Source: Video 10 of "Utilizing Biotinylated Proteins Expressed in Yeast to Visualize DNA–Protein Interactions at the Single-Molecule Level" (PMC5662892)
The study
The authors biotinylate Avi-tagged proteins in budding yeast with the ligase BirA, purify them, label them with streptavidin-coated quantum dots and image them with DNA by TIRF microscopy in a flow cell. No cells are filmed.

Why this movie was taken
It tests the labelling on the origin recognition complex (ORC), biotinylated on Orc1. The probable substrate is 50,055 bp lambda DNA carrying two inserted yeast replication origins, ARS1 and ARS609, tethered at one end to the coverslip and stretched by 100 µl/min flow, left to right in the paper's scheme. ORC-Qdot705 (0.5 nM) was pumped in with ATP and excess flushed out. Single greyscale panel: bright signal is Qdot705, excited at 405 nm; SYTOX Orange-stained DNA was recorded in a separate channel. Exposure 100 ms and interval 100 ms are stated; no clock is printed. Scale bar 10 µm.

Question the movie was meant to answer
Where do labelled ORC signals appear relative to the stretched DNA molecules, and how do they behave under flow?

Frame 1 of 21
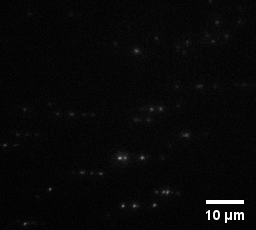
The system is budding yeast ORC, a six-subunit ATPase, outside the cell on flow-stretched DNA. In yeast, ATP-bound ORC recognises the ARS consensus sequence and, with Cdc6 and Cdt1, loads Mcm2-7 helicase to license origins; those partners are not described here, so the experiment concerns ORC binding alone. Each focus reports one or more Qdot705 labels on biotinylated Orc1, presumably within assembled ORC. The probable substrate, tethered lambda DNA carrying ARS1 and ARS609, is invisible in this channel, but the paper's companion DNA movie shows the same field, with single DNA lines about 12 µm long beneath most rows.

ORC is already bound: its foci form rows parallel to the flow axis, some only a close pair, the longer ones spanning about 5–12 µm, which fits within the roughly 17 µm contour length of one 50 kb molecule. Some rows hold three or more foci on one DNA line, more than two origin sites would give, so ORC probably also binds elsewhere. Several downstream foci are dim or drawn out along the flow, perhaps because DNA near its free end fluctuates during the exposure and strays from the TIRF field. The brightest isolated focus lies mid-way along a DNA, whereas about ten dim isolated spots match no visible DNA and are probably label stuck to glass. One well-stretched DNA carries no detectable ORC. Later frames can test whether row members move with a flexible tether, stay fixed, slide or dissociate.

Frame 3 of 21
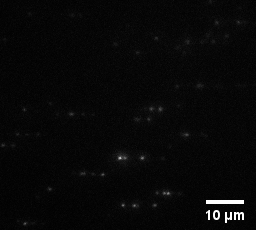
ORC stays on what behaves like flexible, tethered DNA: most foci keep their order within each row over two intervals (about 0.2 s at the stated rate), and none visibly slides past a neighbour. In one three-focus row below the brightest pair, the upstream ORC shifts about 0.15 µm downstream and the last one about 0.6 µm, with a small sideways shift. This graded stretch fits DNA held upstream and fluctuating at its free end, and it argues against that row being dots stuck to glass. A row at the upstream edge instead retracts by about 0.5–0.7 µm, so the molecules fluctuate independently rather than the stage drifting. The lowest three-focus row barely moves; it could be tauter DNA or surface-held label.

The bright isolated focus persists for one interval, then dims sharply, leaving a faint, slightly displaced signal. Quantum-dot blinking, loss of one of several labels or movement out of the TIRF field could explain this, so it does not establish ORC dissociation.

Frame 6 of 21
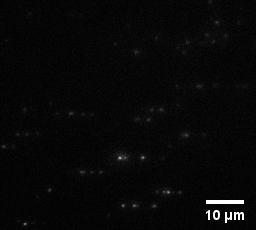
ORC stays bound while its DNA carrier recoils and re-extends. In the flexible three-focus row below the brightest pair, the downstream ORC snaps back about 1.1 µm, springs out about 1.3 µm to slightly beyond its starting place, then retracts about 0.7 µm, whereas the upstream ORC moves only about 0.3–0.4 µm each time. All three keep their order, so these reversals fit thermal fluctuation of a flow-stretched tether, with ORC carried along rather than sliding independently. In the companion DNA movie the free end of this molecule jumps back and out in the same frames.

The isolated ORC signal that had dimmed brightens, fades and brightens again within about 0.5 µm of its earlier place, but reaches only about half of its opening brightness. Some label therefore remains there, by blinking or motion through the TIRF field, while loss of one of several labels cannot be excluded. The same caution applies to a downstream focus in the upper cluster that is now almost invisible.

In the lowest row, the two upstream foci hold still while the last wavers by about 0.2 µm, the pattern expected if the first two lie nearer the tether. No clear binding or loss is visible over about 0.3 s.

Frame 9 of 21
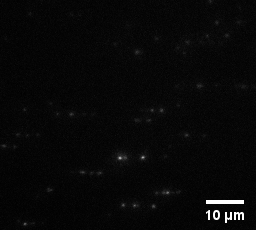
ORC remains bound at the same relative sites along DNA that keeps breathing against the flow. In the flexible three-focus row, the last ORC moves about 0.6 µm downstream in one interval, then retreats roughly 1 µm over the next two, while the upstream one shifts only about 0.3 µm. Their order holds, so the carrier stretches and recoils rather than ORC sliding.

The five-focus row now shows the same gradient: its first ORC retracts about 0.1 µm and its last about 0.4 µm at the end of this interval. If that row is one DNA, five positions within 6 µm exceed its two inserted origins, strengthening the case for ORC at other sequences; overlapping DNAs remain possible.

The brightest pair and its neighbour stay almost fixed while a faint signal further downstream wanders over half a micrometre, as expected toward a free end, although surface-held label could also explain the stillness. Signals in the downstream cluster fade and return, so no dissociation is established.

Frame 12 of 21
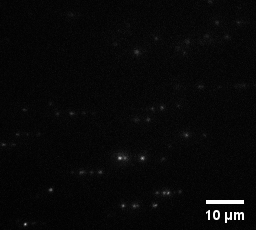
ORC remains bound and in fixed order on every row that can be followed, while each DNA stretches and recoils on its own schedule. The five-focus row extends first, its first ORC moving about 0.25 µm downstream, its third about 0.4 µm and its last about 0.65 µm, then relaxes. Its third signal sharpens and brightens during the extension, as if tauter DNA held the label steadier or nearer the surface. One interval later the flexible three-focus row extends, its last ORC by about 0.6 µm and its first by about 0.25 µm, then recoils. Independent timing points to thermal fluctuation rather than a shared flow pulse.

Above the bright pair, two ORC foci instead swing sideways together over three intervals, the downstream one further (roughly 0.7 against 0.4 µm). Flow tension probably restrains sideways motion least toward the free end.

A second isolated ORC signal, upstream of the lowest row, jumps nearly 1 µm upstream, dims, then returns bright. In the companion DNA movie it sits at the free end of a molecule about 9 µm long, which explains its mobility; blinking could contribute to the dimming. The bright pair stays put and lies at the upstream, tethered end of its DNA, where little motion is expected. No ORC visibly slides or clearly dissociates.

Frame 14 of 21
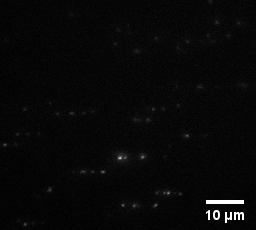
ORC remains bound while its DNA carriers swing sideways as well as stretch. The brightest pair stays put, but the next ORC downstream shifts about 0.35 µm sideways and the faint one beyond it about 0.6 µm the same way, mostly in the last interval. A deflection that grows downstream fits one DNA pivoting about a held upstream point, so that neighbour is on flexible DNA, with the pair near the tether.

The two ORCs above the pair move on a different schedule: they swing the opposite way one interval earlier, then partly back while extending downstream by about 0.4 and 0.5 µm. In the five-focus row mainly the last ORC moves, about 0.5 µm sideways, most of it in the first interval, as expected near a free end. The stillness of the bright pair and the different timing of each row rule out a shared drift. The flexible three-focus row meanwhile lengthens, by roughly 0.3, 0.3 and 0.7 µm from first to last ORC, keeping its order; most of this happens in the first interval, after which only its last ORC advances.

The isolated ORC upstream of the lowest row dims and shifts again, and faint signals flicker elsewhere; neither establishes binding or release.

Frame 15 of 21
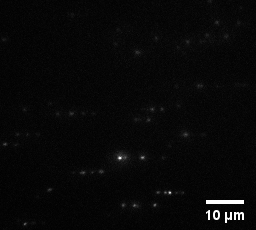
ORC stays bound while one DNA extends and others recoil, and this extension shows clearly that the five-focus row rides on a single molecule. From first to last, its ORCs move downstream by about 0.2, 0.3, 0.4, 0.5 and 0.6 µm, keeping their order, and the last swings back into line after its earlier sideways excursion. A continuous gradient like this is expected of one tether gaining extension toward its free end, and chance overlap of separate DNAs would be unlikely to produce it. ORC is therefore probably bound at more than the two inserted origins. Its third signal sharpens and brightens, perhaps as the DNA moves closer to the surface; blinking could also contribute.

The flexible three-focus row relaxes meanwhile, its last ORC retreating about 0.45 µm and the others by 0.1 µm or less. Downstream of the fixed bright pair, the neighbour and faint signal reverse their sideways swing, as a pivoting tether would.

The brighter member of that fixed pair, near the tether, steps up in brightness by roughly 40% within one interval without moving, while other steady foci do not. With free label flushed out, a quantum dot switching on in a multiply labelled focus is likelier than a new ORC arriving, though the movie cannot tell them apart. A faint signal at the upstream edge also brightens, but its earlier presence argues against new binding.

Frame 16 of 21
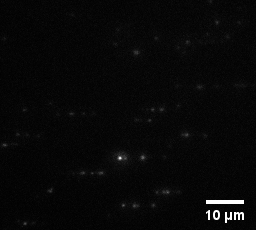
ORC stays bound while the DNA under the five-focus row reverses its extension. From first to last, its ORCs retreat upstream by roughly 0.3, 0.4, 0.6, 0.8 and 1.1 µm, keeping their order, although the last two are too faint to place precisely. Extension and recoil now both show displacement growing downstream, strengthening the one-molecule reading. The third signal loses its brightness as the row recoils and blurs, so its earlier brightening probably reflected DNA lying steadier or closer to the surface, rather than more ORC binding.

In the lowest row, the two upstream ORCs hold still while the last retracts about 0.4 µm, more than its earlier wavering. All lie on one DNA in the companion movie, the first two about 3 and 6 µm from its upstream end and the last near its free end, so this contrast is what a tether would give; pinning of the upstream part remains possible. The flexible three-focus row barely changes length, but its last ORC swings about 0.35 µm sideways, back into line. One upstream signal fades elsewhere, but blinking or movement out of the TIRF field could explain this without dissociation.

The brighter member of the fixed pair keeps the higher brightness it has just gained.

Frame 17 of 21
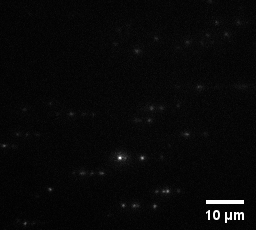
ORC remains bound while its DNA carriers change direction independently. In the lowest row, the two upstream ORCs hold still but the last moves about 0.4 µm downstream and slightly sideways, largely undoing its recent recoil. That reversal strengthens the case that it rides on flexible DNA, while the upstream two could be near the tether or on glass.

Beyond the fixed bright pair, the DNA instead recoils: the neighbouring ORC shifts upstream by only about 0.1 µm and the faint one by about 0.7 µm, the gradient expected of one molecule pulling back from its free end.

The five-focus row pauses along the flow axis and shifts about 0.2 µm sideways as a unit. Its third signal sharpens and brightens again without changing place along the row, which suits steadier DNA or DNA closer to the surface, though blinking remains possible. The isolated ORC also condenses from a smear to a compact spot, probably because it moved less during this exposure. No binding, sliding or dissociation is established.

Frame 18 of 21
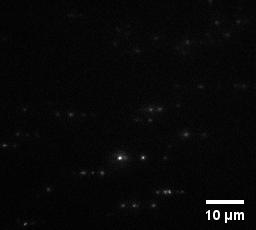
ORC stays bound as two of the DNAs swing back into extension, each with displacement growing toward its free end. Beyond the fixed bright pair, the neighbouring ORC moves about 0.2 µm downstream and the faint one about 0.8 µm, reversing the recoil just seen, so both are probably on one flexible molecule. In the five-focus row, the first three ORCs advance about 0.25, 0.4 and 0.5 µm. The last two resolve again from a single blurred signal, so their exact shifts are uncertain, but the row lengthens and keeps its order.

Other carriers behave differently. The last ORC of the lowest row retracts about 0.3 µm while its upstream partners hold, and the two ORCs above the bright pair retreat and swing sideways. The isolated ORC upstream of the lowest row shifts about 0.45 µm upstream and dims.

A faint signal on a dim upstream DNA returns, now resolved as a doublet along the flow. It was visible at the same place before fading one interval ago, so this is an old signal re-entering the TIRF field or blinking back on, rather than new ORC binding.

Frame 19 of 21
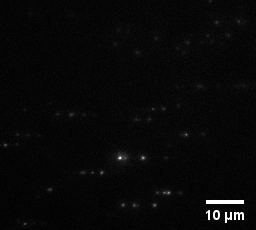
ORC stays bound while the DNAs again stretch and relax independently. In the upper of the two-focus rows above the bright pair, the first ORC moves about 0.5 µm downstream and the second about 1 µm, the free-end gradient expected of one flexible molecule. A two-focus row at the upstream edge extends too, by roughly 0.25 and 0.5 µm. The five-focus row instead recoils slightly: its first three ORCs retreat by about 0.1–0.2 µm and its last two blur together, probably because DNA near the free end moved more during the exposure.

The fixed pair's neighbour hardly moves, while the faint ORC beyond it drifts about 0.3 µm downstream and dims. In the lowest row only the last ORC moves, about 0.3 µm downstream, again undoing its recoil. The isolated ORC upstream of that row returns about 0.4 µm downstream.

The faint upstream doublet dims and blurs again at the same place. Repeated fading and return favours blinking or passage through the TIRF field over binding and release.

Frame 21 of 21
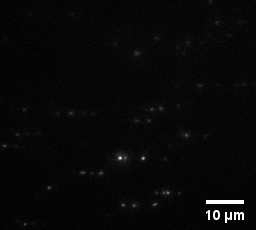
ORC is still bound as the movie ends, while its DNA carriers keep relaxing and re-extending out of step. In the upper two-focus row above the bright pair, both ORCs first creep about 0.1–0.2 µm further downstream, then recoil by about 0.4 and 0.9 µm, undoing much of the earlier extension. The upstream-edge pair also retracts and swings sideways, its second ORC moving further. In the lowest row only the last ORC swings, about 0.2 µm one way and then 0.45 µm back, which fits flexible DNA beyond two held points. The isolated ORC upstream of that row shifts about half a micrometre sideways but stays bright.

Some downstream-cluster signals dim while another brightens, so blinking or movement through the TIRF field still suffices.

Over about 2 s, then, ORC rides on tethered DNA, probably at more than the two inserted origins, without visible sliding or established release. In optical-trap work yeast ORC does diffuse along DNA, in slow and fast populations of about 0.06 and 1 kbp² per second (PMC7998030). At that slow rate it would wander only about 0.1 µm here, hidden beneath the motion of the DNA; fast sliding, about half a micrometre, should show on the still foci near the tethers and does not. Two seconds is too short to measure a binding lifetime, and nothing here assigns sites to ARS1 or ARS609.

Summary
Budding yeast ORC is the ATP-binding complex that marks replication origins. Here purified ORC carrying Qdot705 on Orc1 is already bound when the movie begins (0 s), in rows along the flow. The companion DNA movie of the same field shows stretched DNA, mostly about 12 µm long, beneath those rows. Flow pulls each molecule downstream while thermal motion makes it recoil and swing, and ORC is carried along. The five-focus row shows this best. At about 1.4 s its ORCs moved roughly 0.2 to 0.6 µm downstream, the shift growing toward the free end. At about 1.5 s they recoiled by 0.3 to about 1.1 µm, keeping their order. Other rows stretched and relaxed at different times, so stage drift cannot explain the motion. The bright pair and the upstream foci of the lowest row stayed nearly fixed, as expected nearer a tether. Some signals dimmed and recovered, one isolated focus only partly, and the brighter member of the pair stepped up by about 40% at 1.4 s. By 2.0 s no sliding, new binding or release was established. Times assume the stated 100 ms interval.

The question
The movie answers this well once paired with the DNA movie. Labelled ORC lies mainly along stretched DNA, often three to five foci per molecule (frame 1, maintained through frame 21), while about ten dim isolated spots match no visible DNA, and one DNA carries no detectable ORC. Under flow ORC behaves as cargo on flexible DNA. Its scatter along the flow grows from about 0.02–0.05 µm within 3 µm of the upstream end to 0.1 µm midway and mostly 0.15–0.35 µm near the free end. The last ORC of the flexible and five-focus rows moves with its DNA end in the same frames (correlations 0.92 and 0.84, lost when shifted by one or two frames in the matching direction). Most off-DNA spots scatter by only 0.03–0.07 µm, as stuck label should. The movie cannot assign sites to ARS1 or ARS609, exclude pinning for still foci near a tether, or measure lifetimes beyond about 2 s.

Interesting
First, one molecule probably carries more ORC than its two inserted origins. Lambda DNA has no second strong ORC motif, and in related work ORC needed Cdc6 for its ARS specificity (PMC9399094); no Cdc6 is described here, so non-origin binding is a likely cause. I am fairly sure of extra sites and less sure of their cause. Adding Cdc6, DNA without origins, competitor DNA and a salt wash would test this.

Second, on ten molecules with visible ends, 22 of 29 foci lie in the downstream half, and several molecules share positions near 55%, 77% and 97% of their length. This could reflect preferred sequences or end binding. My confidence is low: the recurrence exceeds chance only weakly, and not clearly once the ends are left out. Mapping many molecules of known orientation would decide.

Third, at frame 15 the brighter member of the tether-proximal pair brightens abruptly and stays bright to the end without moving, while its partner dims gradually to about half by frame 18 and recovers by frame 20. Quantum dots switching state in multiply labelled foci are likelier than ORC arriving and leaving, with moderate confidence. Dual-colour or non-blinking labels, longer recordings and dots without ORC would separate these.

